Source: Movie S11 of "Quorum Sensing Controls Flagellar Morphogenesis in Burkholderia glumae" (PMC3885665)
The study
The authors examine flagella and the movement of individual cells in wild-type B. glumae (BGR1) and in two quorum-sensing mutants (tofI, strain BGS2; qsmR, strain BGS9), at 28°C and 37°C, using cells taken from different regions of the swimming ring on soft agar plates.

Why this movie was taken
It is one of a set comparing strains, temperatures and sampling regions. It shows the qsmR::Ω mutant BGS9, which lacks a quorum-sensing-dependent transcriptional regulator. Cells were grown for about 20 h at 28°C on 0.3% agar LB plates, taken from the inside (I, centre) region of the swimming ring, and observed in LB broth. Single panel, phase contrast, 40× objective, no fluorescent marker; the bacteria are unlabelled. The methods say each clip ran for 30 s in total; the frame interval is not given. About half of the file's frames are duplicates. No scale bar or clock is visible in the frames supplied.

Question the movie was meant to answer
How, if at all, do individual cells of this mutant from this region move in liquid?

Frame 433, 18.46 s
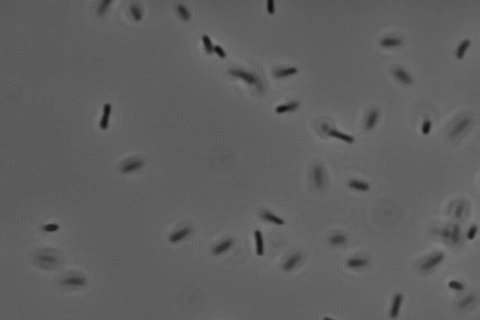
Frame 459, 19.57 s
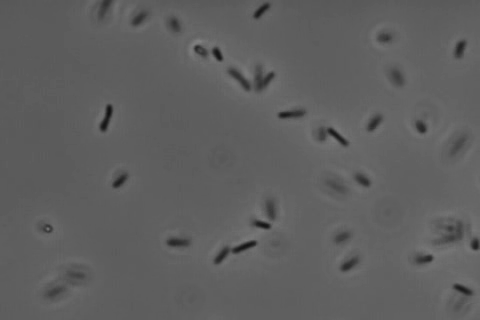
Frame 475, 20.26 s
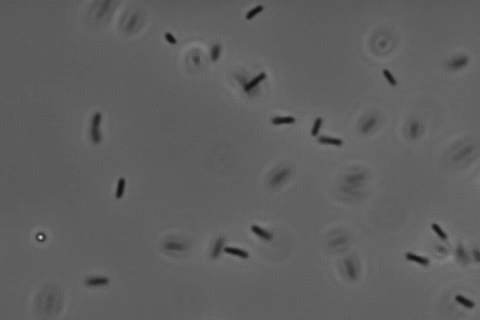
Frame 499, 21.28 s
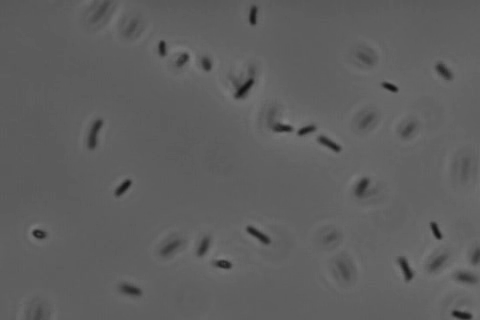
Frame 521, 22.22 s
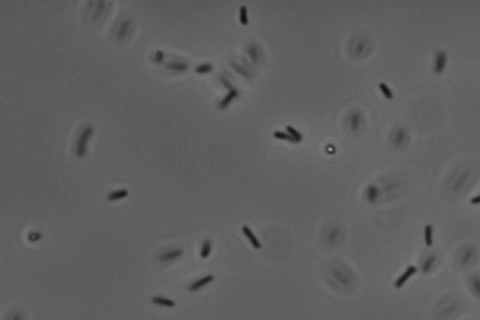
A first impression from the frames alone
A free qsmR-mutant cell turns persistently in one sense for seconds without swimming. Seen: the rod cycles flat, steep, end-on and opposite slant almost in place, mostly in one sense, for about 9 s. The notes describe one pose sequence repeating in about 0.6 s near 24 s. Shorter neighbours turn more gradually, and the rod shifts with the weak drift, so a fixed tether is unlikely. Established: thermal rotation reverses at random, and rotational drag rises steeply with length, so a longer rod should turn more slowly. Inference: a flagellar motor still delivers torque, but the filament is too short, misplaced or opposed to give thrust. QsmR loss plus ring-centre conditions may then uncouple torque from propulsion rather than simply remove flagella.

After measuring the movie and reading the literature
Mutant cell spins in place without swimming
One bacterium lacking a quorum-sensing regulator spins in one direction for about nine seconds while only drifting with its neighbours, which is the spinning the source paper itself reports and explains by flagella growing in the wrong places.

What could not be tested comes first. The cells are unlabelled and no motor-blocked or flagellin-null movie is available, so why this cell spins is inference. The 37°C movie, where most cells lack flagella, is a weak control: 0 of 20 tracks spin, against 4 of 70 here.

What is seen is firm for one cell. A rod of the Burkholderia glumae mutant lacking QsmR turns almost in place near the right edge, followed frame by frame. Over frames 433-641 (8.9 s), 92 of 100 measured steps are clockwise, averaging about 450 degrees per second and about eleven turns in all. In a slow stretch, frames 441-469, 13 of 13 steps are small and clockwise, so the frame rate does not create the sense there; 13 of the 100 steps are large enough to be ambiguous. Six neighbours of similar or greater length turn at 26 degrees per second or less, and the rod drifts as they do. Thermal turning is excluded, and a local flow or a tether to the glass is unlikely.

Some measurements limit the claim. The rod goes end-on, so it turns in three dimensions. A rod of the same length at the same place turned the other way before about frame 321 and clockwise from about 349, and there were stretches with little net turning. Cells overlap at the change, so an axis flip, motor reversal or mistaken identity cannot be separated. Only 3 of 70 tracks spin with one clear sign, and two of these may be the same cell.

In the tofI mutant from the same ring region 6 of 88 tracks turn fast and 2 of 88 keep one sign. The ring-edge movie gives 0 of 14 one-signed tracks; the wild type gives only a cell that stays in place, probably tethered. Fast swimmers are under-sampled in both.

The source paper already reports this. It states that ring-centre mutant cells tumble and spin, cites this very movie, and links it to nonpolar flagella, to mislocalised FlhF and to an flhF mutant that also spins. Figure 5K plots coiled tracks; of 80 tracks tested, this rod's best matches the red coil (12 px against 40 px for the next), just before the flagged window, so the authors probably plotted this cell. Misplaced flagella that give torque but little thrust is the best explanation, about 80% for this cell. Nearest other paper opened is P. aeruginosa without FlhF, in tethered cells. The only addition is a signed rate for one cell, of little further interest.

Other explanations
1. Thermal rotation, <0.01: 92 of 100 steps one sign, about 11 turns; the six equal-length neighbours sum to 223 deg or less. 2. Local flow, about 0.01: the rod just above turns slowly and irregularly. 3. Tether to glass, about 0.04: the cell drifts about 60 px and goes end-on, unlike the pinned wild-type cell that moves 2-6 px per window. A tether to another drifting cell before about frame 400 is not excluded. 4. Normally placed flagella in a long tumble, or one motile flagellum with poor thrust, about 0.15: cannot be excluded for one unlabelled cell. 5. Aliasing creating the sense, about 0.02: the slow stretch is 13 of 13 clockwise. The apparent reversal near frames 321-349 may be an axis flip, motor reversal or cell swap; undecidable here.

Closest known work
Nearest: PMC3885665 (source, opened): same strain, movie, behaviour and explanation. Left as new: only a signed rate and duration for one cell. PMC6855561 (opened at search words): P. aeruginosa lacking FlhF has a randomly placed working flagellum and keeps rotating longer, but tethered by antibody. PMC8009987 (opened at search words): FlhF/FlhG placement in V. parahaemolyticus; no free spinning passage found. PMC7332011 and PMC11478832: not opened, search results only.

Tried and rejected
Frame duplication as cause of stepped turning: none among kept frames. Fixed pivot: the cell drifts. Tracker artefact: neighbours give near zero and a visibly turning wild-type cell is detected. Window counts from a check (8 of 155 against 0 of 154) were dropped as evidence because windows from one cell are not independent; per-track counts replace them. One motor switching: undecidable. Fast swimmers are under-sampled in S2 (2 tracks) and S10 (14 tracks), so those are weak comparisons.

